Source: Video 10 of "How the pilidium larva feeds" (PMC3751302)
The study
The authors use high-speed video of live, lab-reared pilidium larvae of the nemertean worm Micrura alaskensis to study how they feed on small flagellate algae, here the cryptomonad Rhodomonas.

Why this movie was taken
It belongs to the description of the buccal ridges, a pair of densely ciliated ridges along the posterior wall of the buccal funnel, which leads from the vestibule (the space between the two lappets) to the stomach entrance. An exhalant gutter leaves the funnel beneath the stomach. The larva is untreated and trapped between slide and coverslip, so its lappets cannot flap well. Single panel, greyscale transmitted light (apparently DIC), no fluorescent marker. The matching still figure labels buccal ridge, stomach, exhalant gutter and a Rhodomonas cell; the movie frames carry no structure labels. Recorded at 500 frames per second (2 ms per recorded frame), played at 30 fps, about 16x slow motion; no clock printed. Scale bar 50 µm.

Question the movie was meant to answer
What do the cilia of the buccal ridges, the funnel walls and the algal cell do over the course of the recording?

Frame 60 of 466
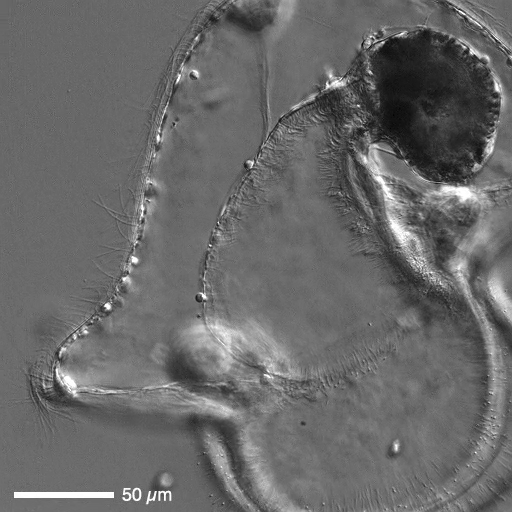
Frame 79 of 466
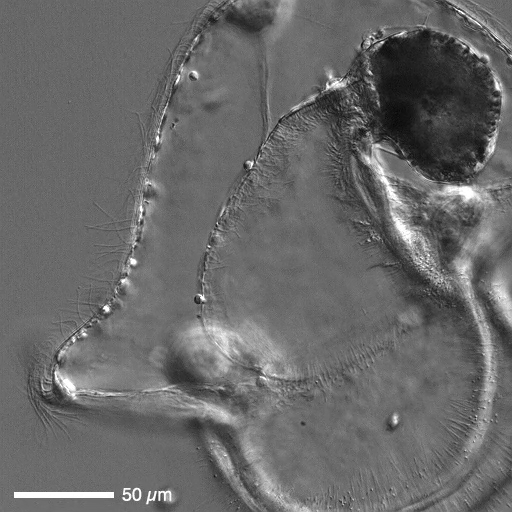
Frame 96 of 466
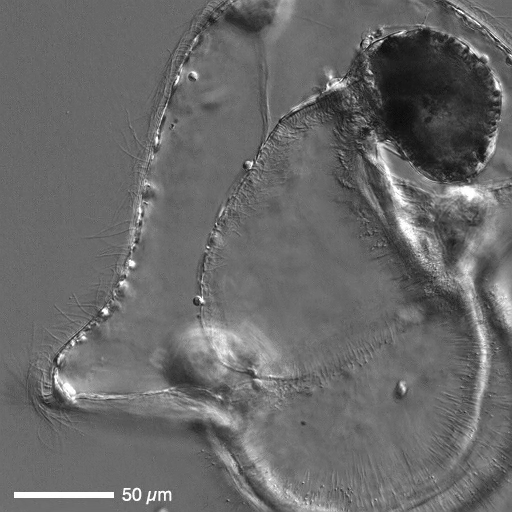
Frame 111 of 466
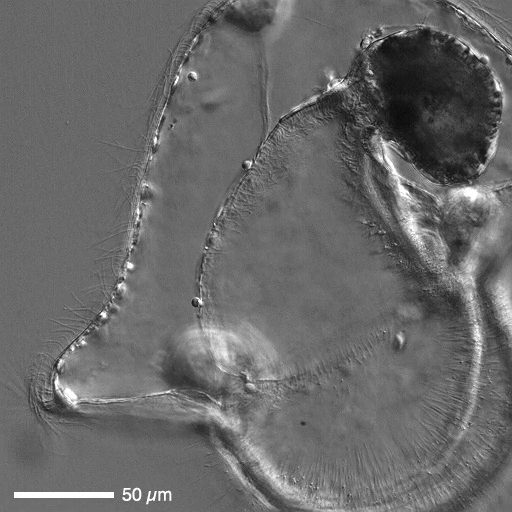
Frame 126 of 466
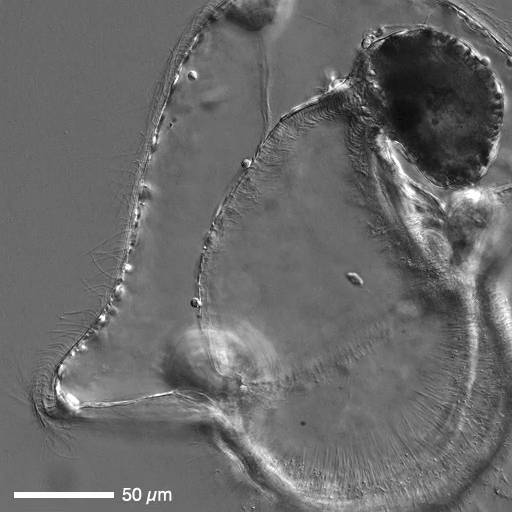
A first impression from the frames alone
Muscle and two ciliary systems switch together before the prey visibly touches the larva. Seen: within a few tens of ms the lappet draws in, inner-band cilia stand up, the ridge wall moves back and the ridge beat rises from about 12 Hz. The alga-like cell is then about 70 µm from the ridge and touches nothing visible. Inference: one fast signal probably reaches both muscles and ciliated cells. Remote detection (chemical or hydrodynamic), contact by a cell outside the focal plane, and a spontaneous contraction all remain possible. One event cannot separate them.

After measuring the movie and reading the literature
One capture response: walls move before throat cilia
In one recorded response of a swimming worm larva to an algal cell already inside it, the body walls began to move about 25-40 ms before the upper throat cilia sped up; whether the larva sensed the alga from a distance is not shown, because the alga lay beside a fine filament about 100 ms earlier and a second cell was near the larva's edge.

The tests that would settle the first reader's inference were not possible: there is one event here, no particle-free control, no second view and no nerve recording or block. The trigger and the signal are therefore untested.

The event itself is real. A fixed image mark does not move and no cut falls in the window. At 9 of 10 fitted sites the walls begin to move at frames 52-55.5, within 7 ms; the lower ridge wall follows at 57. The alga moves inward from 57.5, after the walls, so it is probably carried by the contraction (inference).

'Switch together' holds for the walls but not cleanly for the cilia. On 3 of 3 lines the upper-ridge wave is faster in the window centred on frame 70 than in the one on 62, about 25-40 ms after wall onset, and the lower ridge is later. The beat goes from about 11-12 to 36-42 Hz. Slopes are noisy, two lines reach 0.84-1.05 px/frame even before onset, and stroke picking at one site was irregular. Inner-band cilia visibly rise by 62-66, but a rim-following test passes at frames 65, 82 and 96, so its place in the order is open.

Video 11 repeats the coupling, 1 of 1 timed event, with the alga away from the ridge. It does not test the order, because its slow resting strokes leave a gap around lappet onset. Two of two earlier wall twitches in that file left the ridge rate unchanged. Videos 6, 7, 8 and 9 were viewed, not timed.

'Touches nothing visible' is true at frame 52 but misleading. In frames 1-2 the alga lies in focus at the end of a filament from the rim, about 100 ms before the response, in projection only. A second alga-sized cell is in focus outside the anterior lappet edge at onset, about 25 µm off by eye, within the reported 40 µm cilium length. Remote sensing remains possible but is not needed. The paper's statement that inner-band collar cells are apparently outside the nerve network counts against the first contact being the trigger.

The paper shows this recording in Figure 6E and reports the larva 'noticing' the cell, the roughly threefold acceleration and the ridge withdrawal, and argues for nervous control. I opened only Figure 6 and did not read the Methods. An annelid circuit already joins collar receptors to cilia and muscle. What remains is a possible ridge lag in one event.

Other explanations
Trigger (shares sum to 100%):
1. Delayed response to the captive alga beside a rim filament at frames 1-2 (about 35%). For: filament ends at the alga in the same focal plane. Against: about 100 ms delay versus 'a few milliseconds' in the paper; inner-band collar cells apparently lie outside the nerve network; contact seen only in projection; the filament may belong to the alga.
2. Second cell near the primary band (about 30%). For: in focus at onset, about 25 µm off by eye, within the reported 40 µm cilium length; in one Video 8 capture the lappet moved with the alga about 35 µm off by eye; left rim and anterior lobe fit earliest, by 1-3 frames only. Against: no contact seen, not captured, distance not measured by software.
3. Remote chemical or flow sensing (about 15%). For: no contact visible at frame 52. Against: 1 and 2 not excluded.
4. Spontaneous contraction or touch out of focus (about 20%). Untested; one event cannot tell.

Ridge lag: wall pull speeding the ridge mechanically (about 20%). For: it follows the walls. Not tested. Stroke phase: a resting stroke takes about 88 ms, so part of the lag may be phase; wave slopes argue some is real, but are noisy.

Video or drift artefact (under 3%): a check.

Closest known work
PMC3751302 (source, opened): nearest. Same event and larva, ridge acceleration with ridge withdrawal, inner-band switch, whole-animal response. It calls ridge motion and beat simultaneous. Left as new: only a possible 25-40 ms lag of the upper ridge beat, n = 1.

PMC6294549 (opened at passages): Platynereis collar receptors drive both ciliary closure and muscle-driven parapodial raising to near-field water disturbance, and the two onsets can be uncoupled. Same kind; differs as annelid, escape, and cilia stop rather than speed up.

PMC3670813 (opened, but only a reference-list passage returned; abstract): nerve net in another pilidium, anatomy.

PMC5531833, PMC7017327: abstracts only; nervous coordination of separate ciliary bands.

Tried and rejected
Rejected: a fixed order muscle, inner band, ridge. The rim-following inner-band test supports it at 1 of 3 sites only. Rejected: Video 11 as a repeat of the order; its stroke times cannot resolve it. Rejected: remote detection as shown.

Failed measurements: spectra after frame 20 sat at 9.8 Hz from body motion; a 35-39 Hz peak separates only from frame 231. Fixed-point stroke picking was patchy; ridge-following picking was irregular at some sites. Second-cell tracking locked on scale-bar text. Stomach trace too noisy. The ray test found the alga's own edge. Video 11 lappet displacement hit its search limit after 1211. Video 9's ridge was not clear enough to time.

